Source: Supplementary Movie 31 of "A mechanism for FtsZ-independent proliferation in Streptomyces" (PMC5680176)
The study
The authors compare wild-type Streptomyces venezuelae, a bacterium that grows as branching filaments (hyphae) from the tips, with a mutant lacking the division gene ftsZ. They damage the mycelium mechanically or with lysozyme, which attacks the cell wall, and film what follows.

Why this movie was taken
It belongs to the lysozyme-pulsing experiments, and the text cites it among the wild-type examples. Wild-type spores are loaded in a CellASIC ONIX microfluidic chamber and grown in TSB medium at about 32 °C. The general protocol is four pulses, two at 10 and then two at 100 µg/ml lysozyme, with lysozyme-free medium between them. Single greyscale transmitted-light panel (apparently phase contrast), no fluorescent marker; the paper takes a change from phase dark to phase pale as lysis. Images every 5–15 min according to the methods (probably 5 min here; the movie's own description was not available). 206 frames; no clock, scale bar or pulse marks in the frames seen.

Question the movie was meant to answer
What happens to the different parts of a wild-type mycelium during and after lysozyme pulses?

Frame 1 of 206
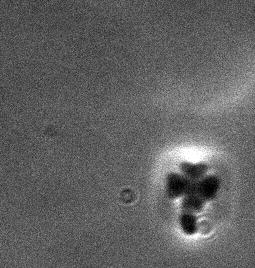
One *Streptomyces venezuelae* spore rests against a support post of the chamber and has not yet visibly germinated: it is short, compact and strongly phase dark, with no germ tube leaving it. The darkness reflects dense, intact cytoplasm, and it is the baseline against which a later turn to phase pale would report lysis. The four-lobed dark figure above the spore is most likely the moulded post rather than more spores, because the same haloed figure recurs at regular spacing in other movies of this study. The spore's upper side is therefore partly hidden, and the post may steer what grows from it. The faint rings nearby could be empty spore coats or debris; I would not call them living cells.

From other work, a spore takes up water, resumes metabolism and extends germ tubes. These grow only at their tips, where DivIVA-based complexes direct insertion of new peptidoglycan, and branches arise when new tips form along older lateral wall. FtsZ-dependent cross-walls divide a vegetative hypha at irregular intervals into compartments without separating them (PMC8748795), and thinner membrane partitions have also been described in young *Streptomyces* hyphae (PMC4990651).

Lysozyme cuts the glycan strands of peptidoglycan, so turgor can burst the cell where the wall gives way. The experiment asks whether such damage empties the whole connected mycelium or stays confined, and which parts can resume growth. Nothing here suggests a pulse has acted yet.

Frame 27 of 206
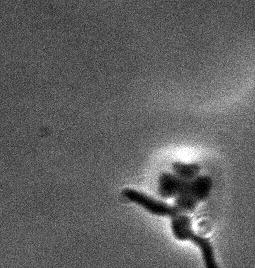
The spore has germinated and set up two growing poles. It lengthened and swelled first, by about frame 9, which fits water uptake and renewed metabolism. It then sent out two germ tubes almost together from roughly opposite ends by frame 14, though the post partly hides the base of the upper-left one. That tube lengthens faster between frames 23 and 27 than just before, and the other has already grown out of view. Such acceleration would fit tip complexes maturing and drawing on a larger cytoplasm for wall precursors, but nothing here labels DivIVA.

Everything growing in view so far traces to this one parent.

Both tubes and the spore body remain phase dark, so no lysis is visible. Any cross-walls are not resolved, so I cannot say whether the two arms are still one compartment.

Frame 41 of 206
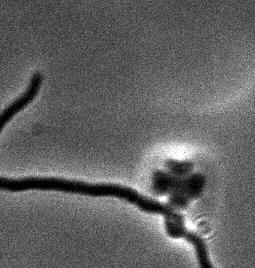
The germ tube is now a hypha in sustained tip growth. Its older bends near the spore keep their shape while new length appears only at the far end, as expected if wall is inserted at the pole. The tip advances nearly twice as fast by frames 36–39 as at 27–29, reaching about one hyphal width per frame, then leaves the view by frame 41. Such speeding up fits a longer cytoplasm feeding one tip, and no side branch has formed here yet to share that supply.

A second hypha enters from the left at about frame 34, before the first reaches that edge, so it cannot be its branch. It probably comes from another spore, so this mycelium may have more than one parent.

The germinated spore body looks slightly paler in its upper part. Since both attached tubes stay dark, and one is seen growing, this is not lysis; thinning or redistribution of cytoplasm could explain it, and so could the halo of the adjoining post. Nothing suggests lysozyme damage.

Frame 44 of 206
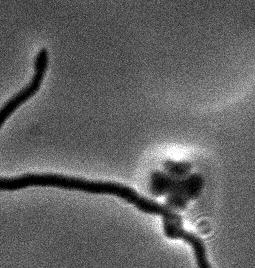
The growing pole of the second hypha hesitates and then restarts. Between frames 40 and 42 it advances at less than half its earlier rate of about one hyphal width per frame, turns more nearly upright and rounds up into a small bulb. By frame 44 it is back at full speed and tapers forward from the bulb. This fits wall being added for a short time over a broader area when the pole stopped advancing, and then being focused again at a re-formed tip. An obstacle, a change of medium or pressure, or a first mild wall stress could each cause such a pause, and no pulse mark tells them apart.

The first hypha bows a little more, although its spore end barely moves. That qualifies my earlier remark that its bends stay fixed. Its older wall is probably being flexed passively, perhaps because its hidden tip meets resistance while still extending, but medium flow could do the same.

Both hyphae and both tubes on the spore remain dark, so there is no lysis. No branch is visible.

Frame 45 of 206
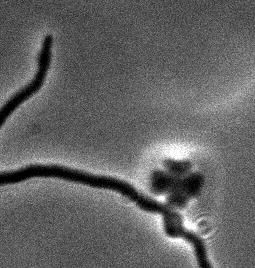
The mycelium keeps extending while its older, already built wall is flexed passively. The first hypha swings and bows further, by most of its own width in mid-length, with almost no movement where it joins the spore. The second hypha's older bend shifts the same way, although less. The chamber post stays put, so this is not stage drift. Because two hyphae move together, medium flow or pushing from growth beyond the view now seems at least as likely as my idea that the first tip alone meets resistance.

The second hypha's tip advances by a little over one hyphal width, but part of that is carriage by its moving stem, so tip extension continues at its recovered speed and is not clearly accelerating. The new length is narrower than the bulb behind it, which stays as a knot in the hypha, as expected of wall that is no longer being remodelled.

Both hyphae stay evenly phase dark and flex smoothly without kinking, as expected of turgid cells with intact wall. There is no sign of lysis or branching.

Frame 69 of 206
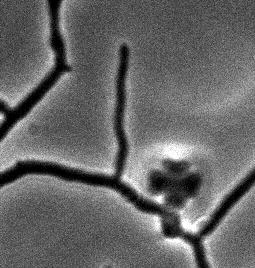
The mycelium has moved from simply lengthening to branching, as established side wall becomes new growing poles. The germ tube beyond the spore branches first, at frame 50. The first hypha follows at about frame 55, then the second hypha buds at the view's edge around frames 61–63, and at its elbow by 65. The elbow bud is still only a short point.

Three of these four sites lie on the outer side of a bend, where *Streptomyces* branches are known to emerge preferentially. In other work such branches grow from DivIVA foci that break off from the tip focus and are left behind in the wall (PMC3297577), so curvature probably helps choose the place, although no protein is visible here.

The first hypha's branch then advances steadily, by just under one hyphal width per frame, and stays clearly thinner than its parent. A steady rate suggests its tip machinery is already working and well supplied.

The spore body remains partly pale, but branches have now grown from both of its arms, which argues against lysis. All hyphae stay phase dark, so no lysozyme damage is visible.

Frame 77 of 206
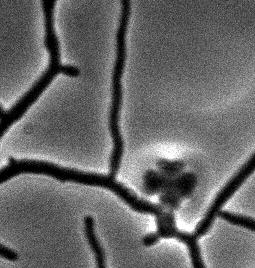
The mycelium is adding growing poles, now including one on the old spore body. A third outgrowth leaves the germinated spore's lower side by frame 72 and lengthens into a short stub. Meanwhile the body's pale upper part darkens again, which argues strongly against lysis and fits dense cytoplasm refilling a cell that is still synthesising wall.

The elbow bud becomes a short, round-ended branch, confirming it as a real pole, and a small point at the first hypha's outer bend may be another. The established branch keeps its earlier rate until it leaves view.

Three more tips enter, from below, from the right and from the lower left, of unknown parentage. The right-hand one looks like a branch of the spore's other arm by frame 77, but it grew inward and met that arm's side at about frame 76. Contact does not show fusion, and the tip may stall or pass over or under.

All hyphae remain phase dark, so there is no sign of lysozyme damage.

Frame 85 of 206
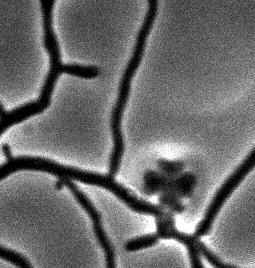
The mycelium is becoming crowded enough that its own growth bends it. The right-hand tip did not stall or fuse: it slides down the spore arm to the fork by about frame 80, then its stem bows aside, as expected if the tip is wedged while wall is still being added. That makes it a visitor, not a branch of that arm. The tip from below likewise meets the first hypha by frame 84 and bows behind the contact.

The second hypha's straight stem folds sharply between frames 81 and 82, then holds the bend. That is too sudden for growth, so it is probably buckling under compression, perhaps at a locally softer point. The stem stays phase dark, so it has not burst. The first hypha's long branch also swings aside by frame 84.

Branching continues: the elbow and spore-body branches roughly double in length, the outer-bend point becomes a thin branch, and a bud emerges from the first hypha's underside. A small point between the spore body and the post is probably another outgrowth of that body. No lysis is visible.

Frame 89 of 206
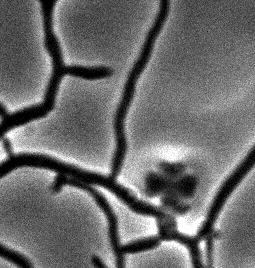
Growth is turning into mechanical load as tips run into neighbours in the crowded mycelium. The hypha from below stays caught against the first hypha and bows by more than its own width, while its front is laid along the first hypha's underside. This fits continued wall insertion behind a trapped pole, though pushing from beyond the view could add to it. The stub at this contact lengthens; I called it the first hypha's bud, but it could equally be the visitor's deflected tip or its branch.

The bowing stem also meets the spore-body branch by frame 87, partly because that branch is still extending. At the fork, the right-hand visitor's stem swings round until it lies beside the germ tube by frame 88, while the germ tube's side branch keeps its place. At that moment a short tip appears on the far side of the side branch. It is probably the visitor's pole, which has passed over or under the branch and turned, although a bud of the branch is not excluded. The visitor looks thin and pale beside the germ tube, but the overlapping phase halos prevent reading this as lysis.

The elbow branch keeps lengthening, the outer-bend branch nearly reaches the second hypha, and another tip enters from below at frame 88. The outgrowth between spore body and post grows slightly. No clear lysozyme damage appears.

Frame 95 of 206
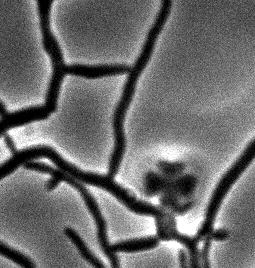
The trapped visitor frees its growing pole, and the load it built up shifts onto its neighbours. Its tip emerges beyond the stub at frame 90, follows the first hypha's underside and meets it again by about frame 94. Its bowed stem swings back partway, as expected if elastic compression is relaxing while wall is still added at the tip. The stub is therefore not the visitor's deflected tip; it is probably the visitor's side branch, though a bud of the first hypha is not excluded. It has barely lengthened.

Between frames 91 and 92 the first hypha's smooth arch folds into an angle that persists. This second abrupt fold again suggests buckling under compression, and the hypha stays dark, so it has not burst.

The spore-body branch lengthens, keeping contact with the retreating stem. The elbow branch reaches the first hypha's long branch by about frame 95, which shows contact, not fusion. The second visitor from below advances steadily, by roughly half a hyphal width per frame. A third tip from below enters beside the germ tube at about frame 92 and grows toward the spore body. The right-hand visitor's tip lengthens beyond the side branch. No lysis is visible.

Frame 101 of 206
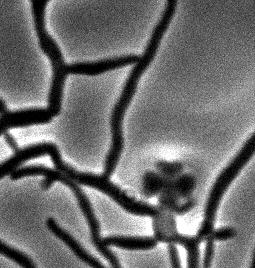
The mycelium begins to widen as one free tip stops. The second visitor from below covers most of its roughly two hyphal widths before frame 98, then only creeps, with its end looking blunter. It has no visible obstacle, so reduced wall insertion, a change of medium or an early lysozyme effect are all possible. Not every pole has slowed: the first visitor's front lengthens along the first hypha and looks thicker and darker, the right-hand visitor's tip extends modestly, and the third tip from below reaches the germ tube's base beside the spore body at about frame 99.

The germinated spore body swells and turns grey at the same time, most clearly between frames 98 and 101. It is now about a sixth wider than at frame 84 and keeps sharp borders, so this is not loss of contents under a collapsing wall; a thicker body can look paler in phase contrast. The first hypha's long branch has also widened, by about a tenth since frame 88. Turgor is probably stretching a wall that has become easier to yield, although ageing hyphae may thicken too.

Load still builds. The first hypha's fold tightens, most clearly by frames 100–101, fitting further compression at an already weak bend, while the elbow branch tilts and appears to push the long branch aside.

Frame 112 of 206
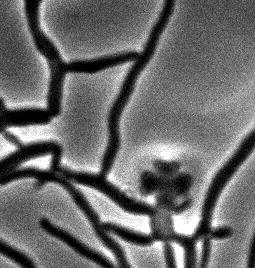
Most visible poles have now nearly stopped adding wall. The second visitor's tip gains only about half a hyphal width over the whole interval, although nothing visible blocks it. The right-hand visitor's tip, the elbow branch and the spore-body branch barely lengthen, far below the earlier branch rate of almost one width per frame. The slowdown is therefore widespread rather than a fault of one tip. Only the first visitor's front clearly advances before leaving the view, and that partly reflects sliding of its stem. Early lysozyme stress, changed medium or reduced turgor could each explain this; in other work, blocking wall synthesis can make *Streptomyces* disassemble its tip complexes.

Meanwhile stored strain relaxes. The first visitor's bowed stem straightens, mostly by frame 107, dragging or releasing the spore-body branch's end upward. The second visitor's stem also swings flatter. The first hypha's fold instead tightens to roughly a right angle, so that weak bend remains compressed.

The spore body stays swollen, pale and sharply bordered while its connected hyphae remain dark, so no lysis is evident. Hyphae that stay this firm and wide argue against a general loss of turgor.

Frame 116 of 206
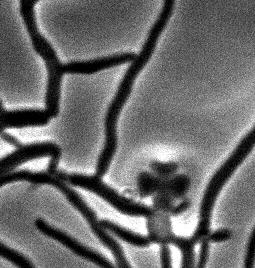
The poles remain almost arrested, and the first possible signs of local wall damage appear without any collapse of the larger hyphae. Nearly all hyphae shift slightly along with the chamber post, so that is whole-sample drift. Beyond it, the second visitor's tip gains at most about a quarter of a hyphal width, and the right-hand visitor's tip and elbow branch gain nothing clear. This supports a sustained arrest.

The short stub beneath the first hypha fades from frame 113 and is barely visible by 116. It may have lost cytoplasm, but tilting out of focus would look similar.

A pale, ring-like body becomes distinct beside the first hypha, between its long branch and the post. It could be membrane pushed through weakened wall, since lysozyme can let turgor extrude such blebs, but no opening is visible and trapped debris would also fit.

The adjacent hypha stays dark, so no leak has emptied it. The spore body remains swollen, pale and sharply bordered, as before.

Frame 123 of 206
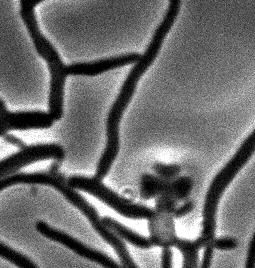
The growing poles remain arrested, and the clearest local change is now at the first hypha's sharp fold. The short segment linking its two dark limbs narrows by about frame 121 and is mostly pale by 123, with the spore-side limb ending abruptly beside it. Repeated bending could have left a weak stretch of wall that lysozyme opened, or the fold could simply have pinched out its cytoplasm or tilted out of focus. If contents were lost, the dark limbs show that the loss did not spread, as expected if cross-walls, membrane partitions or the kink itself seal the gap. None of these is resolved.

The stub below is slightly more distinct again, which favours a focus change over lysis there. The ring-like body keeps its place beside the first hypha, making freely drifting debris less likely, but it does not clearly enlarge as an active bleb might.

Beyond the shared drift, the second visitor's tip, the right-hand visitor's tip and the elbow branch gain no clear length. The first hypha's long branch instead goes on widening, so turgor is still stretching side wall while the tips stand still.

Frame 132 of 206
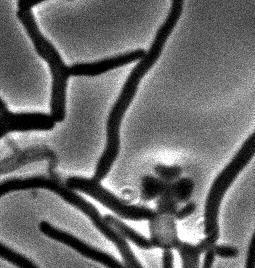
The first hypha's outer limb loses its dense cytoplasm, which is the clearest sign of lysis so far. It is fully dark through frame 130, dimmer at 131 and mostly pale by 132, while its outline persists as an emptying tube. The thin outer-bend branch fades with it, so the two probably shared a compartment. Lysozyme has probably opened the weakened wall somewhere, but no breach is visible.

The loss stops near the fold: the spore-side limb still ends abruptly, and both it and its long branch stay dark. That fits a cross-wall or membrane partition there, though sealing by the kink cannot be excluded.

As the limb pales, the folded segment becomes wider and more distinct, matching its grey tone. I now think its earlier paleness reflected pinching or withdrawn cytoplasm more than separate lysis.

A small bleb-like body also appears near the fork, beside the base of the germ tube's side branch, perhaps extruded membrane. The second visitor's tip remains arrested.

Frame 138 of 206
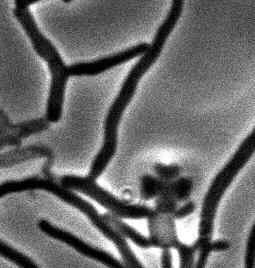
The second hypha now bursts in one part while the rest survives. Its horizontal stem is fully dark through frame 135 and pale at 136, so most cytoplasm is lost within a single frame interval, faster than the first hypha's outer limb emptied. The side branch at the view's edge pales with it and probably shared the compartment. The emptied tube also becomes narrower and sags toward the first hypha's limb, as expected when turgor no longer stretches the wall. Lysozyme is the probable cause, though no breach is visible.

The loss stops at the sharp fold. The limb beyond it, with the elbow branch, stays dark through frame 138 and now ends in a smooth, rounded face. Such a face fits a cross-wall or membrane partition bulging under one-sided turgor, and fits less well with a mere kink. Both lysis boundaries lie near folds, so partitions may mark places where hyphae buckle, but that is a guess.

The other visible compartments stay dark. The second visitor's tip remains arrested, but the elbow branch gains almost half its own width across the burst and a new tip enters at the upper edge by frame 136, so the arrest is beginning to lift.

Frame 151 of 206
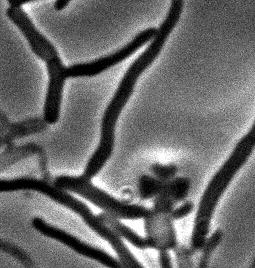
Surviving compartments resume tip growth while lysis continues elsewhere. The elbow branch, sealed off from the burst stem of the second hypha, lengthens gradually by about one and a half of its own widths and bends along the first hypha's long branch. The tip at the upper edge also advances beyond the shared drift. The general arrest has ended, although the second visitor's tip still barely moves. Lysozyme-free medium may have returned, letting intact poles insert wall again, but no pulse mark shows this.

The hypha at the lower-left edge pales by frame 141. The germ tube below the fork empties between frames 143 and 145, together with the short piece that joins it to its side branch. The side branch stays dark and now ends in a blunt face exactly there, as a cross-wall or membrane partition at the branch base would leave it. The spore body on the germ tube's other side keeps its swollen outline, so another boundary probably lies between them.

The right-hand visitor swings up at frames 139–144, showing that its stem and the tip beyond the side branch are one hypha. Its stem then pales at about 145 and its tip dims gradually, so it is probably dying as well.

The second hypha's surviving limb widens locally just beyond the elbow, with a paler centre. Weakened wall yielding to turgor or an incipient branch could explain that.

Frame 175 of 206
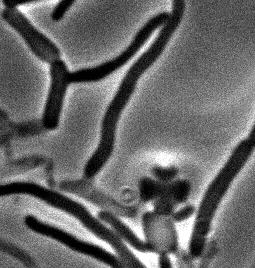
The first hypha loses another compartment, while the long branch growing from it survives. Its spore-side limb is dark at frame 174 and almost empty at 175, so it emptied within a single frame interval, probably because lysozyme-weakened wall failed under turgor, although no breach is visible. The long branch remains fully dark and now ends in a rounded face at its base, which fits a cross-wall or membrane partition separating it from its parent. The swollen spore body does not collapse with the limb attached to it, suggesting another boundary there.

In the second hypha, a sharp border appears at the elbow between a swollen, greyer segment and the dark limb carrying the elbow branch. This favours weakened wall and a separate compartment over the incipient branch I suggested. The right-hand visitor's tip fades gradually, in contrast to the sudden bursts, as if its contents leaked or thinned slowly.

Surviving poles recover slowly: beyond drift, the elbow branch gains about two of its own widths, mostly by frame 163, and the second visitor's stalled tip about half to three-quarters of a hyphal width. Partitioning therefore appears to preserve compartments that can regrow.

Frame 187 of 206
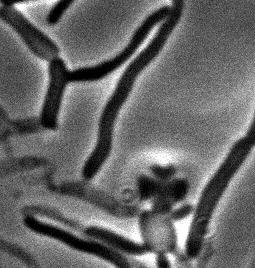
The first visitor's hypha bursts while the hyphae beside it stay intact. Its stem is dark at frame 176 and a faint, narrower tube at 177, so it lost most of its cytoplasm within one frame interval. It also drops from beside the first hypha onto the second visitor, as expected when turgor no longer stiffens a flexed hypha. Lysozyme-weakened wall is the probable cause, and the late timing could mean a stronger pulse or delayed failure. Its former front can no longer be followed to the view's edge, so the emptied tube may have recoiled.

The spore-body branch swings down at the same time, having probably lost this prop, but stays dark, and the spore body keeps its swollen outline. The second visitor, touching the burst tube, also stays dark, showing that contact never joined their cytoplasm.

Afterwards little changes. The tip at the upper edge gains slightly under half a hyphal width beyond drift, while the second visitor's tip gains nothing clear. Recovery remains slow and uneven.

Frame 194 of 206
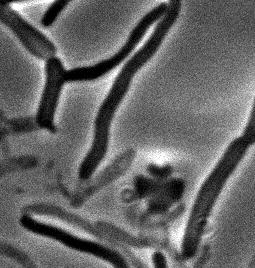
The germinated spore body bursts between frames 189 and 190, and the branch from its lower side empties with it. Its swollen, bright-centred outline and halo collapse to a faint grey remnant, so it had still held contents under turgor, and body and branch shared a compartment. The body's paleness before this was that of a thick, swollen cell rather than an empty one. The short outgrowth between body and post fades too, so it probably belonged to the same compartment.

In the same interval the first hypha's emptied spore-side limb breaks away from the body and swings up beside the long branch. The wall therefore probably gave way at or near that junction, perhaps with outflow pushing the limb.

The third visitor from below, whose tip lay against the body's base, is left dark with its rounded apex exposed. Contact with the burst cell therefore did not harm it. The long branch, the second visitor and the germ tube's side branch also survive.

From about frame 190 a small dark point grows from the corner of the second hypha's surviving limb, where it adjoins the stem that burst. It could be a new pole or a bleb. Nothing more bursts by frame 194.

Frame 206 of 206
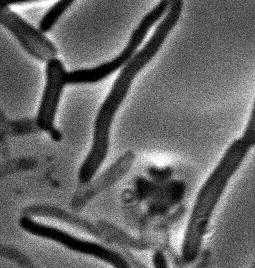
A surviving compartment sets up a new growing pole right beside a dead one. The point on the second hypha's limb, next to the partition that held when its stem burst, has become a thin branch from the corner of the end face. It lengthens gradually by about half a hyphal width over this interval, staying dark and narrow, which fits polar wall synthesis better than an extruded bleb. Why it forms there is unclear; the bulging face may offer membrane curvature that recruits DivIVA, but that is a guess.

The elbow branch of the same compartment extends to the edge of the view, and the upper-edge tip gains perhaps a quarter width beyond drift, nearly reaching the swollen segment. The second visitor's tip remains arrested. Growth is far slower than before damage, and the surviving hyphae are wider: the first hypha's long branch is now about half as wide again as it was at frame 84.

Nothing else bursts, and the emptied tubes stay empty. Lysozyme therefore probably killed this mycelium piecemeal: sealed compartments, bounded by cross-walls or membrane partitions, survived, and some regrew by tip extension and branching.

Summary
A *Streptomyces* mycelium grows by building wall at its tips and makes new tips from older wall. Partitions can divide the shared cytoplasm. Assuming 5 min per frame, one spore beside a chamber post put out two germ tubes by frame 14 (about 1 h). Branching began at frame 50 (about 4 h), and crowding then bent and folded hyphae (frames 81–101). Most visible tips nearly stopped between frames 98 and 112 (8–9 h), while the spore body swelled and hyphae went on widening, without obvious lysis.

Turgid compartments then failed one at a time, probably where lysozyme had weakened the wall, several within a single frame. The first hypha's outer limb emptied at frames 130–132 (about 11 h), the second hypha's stem at 135–136 and the germ tube at 143–145. The first hypha's spore-side limb followed at 174–175, the first visitor at 176–177, and the germinated spore body with its branch at 189–190 (nearly 16 h).

Neighbouring compartments stayed dark, including the germ tube's side branch and the first hypha's long branch, which outlived their parents. The elbow branch regrew slowly from about frame 132, and its compartment made a new branch from about frame 190.

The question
Lysozyme probably killed this mycelium compartment by compartment. Connected parts emptied together up to sharp borders, beyond which cytoplasm stayed dense. Frames 130–145 and 174–175 show this best, and rounded end faces, two of them at branch bases, suggest cross-walls or membrane partitions. In *S. venezuelae* cross-walls need FtsZ (PMC8748795). Some survivors regrew from old tips and one made a new branch, while the second visitor stayed nearly arrested.

The answer is partial. Local death and survival are clear, but no pulse marks separate "during" from "after", no membrane or FtsZ label identifies the borders, and this movie has no mutant comparison.

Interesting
1. Two hyphae folded abruptly under crowding (frames 81–82 and 91–92), and lysis later stopped at or near both folds. Partitions may be mechanical hinges, or folding may promote sealing. Two cases make this suggestive only. Imaging membrane dye and FtsZ-YPet while compressing hyphae would show which comes first.

2. Tips nearly stopped about 20–30 frames before the first clear lysis, and only some recovered. In another movie of the study begun from spores, a free tip also nearly stopped at about frames 112–138 and then resumed, which favours a cause shared across the chamber if the two recordings run in parallel. Wall stress may disassemble tip complexes reversibly. The arrest is fairly certain, its cause is not. DivIVA-mCherry and a fluorescent D-amino acid, with logged pulses, would test this against medium or turgor changes.

3. The first hypha's long branch became about half as wide again between frame 84 and the end, and the spore body swelled long before it burst. Wild-type hyphae under continuous lysozyme in this study also swell before they pale, so loosened wall probably yields to turgor first, although this movie has no untreated control. Measuring widths with and without lysozyme would test this.

4. A surviving compartment branched from the corner of its end face, beside the dead stem (frames 190–206). Exposed curved partitions may recruit DivIVA. The branch is clear, but its link to the partition rests on one case. Imaging DivIVA after laser-cutting neighbouring compartments would test it.

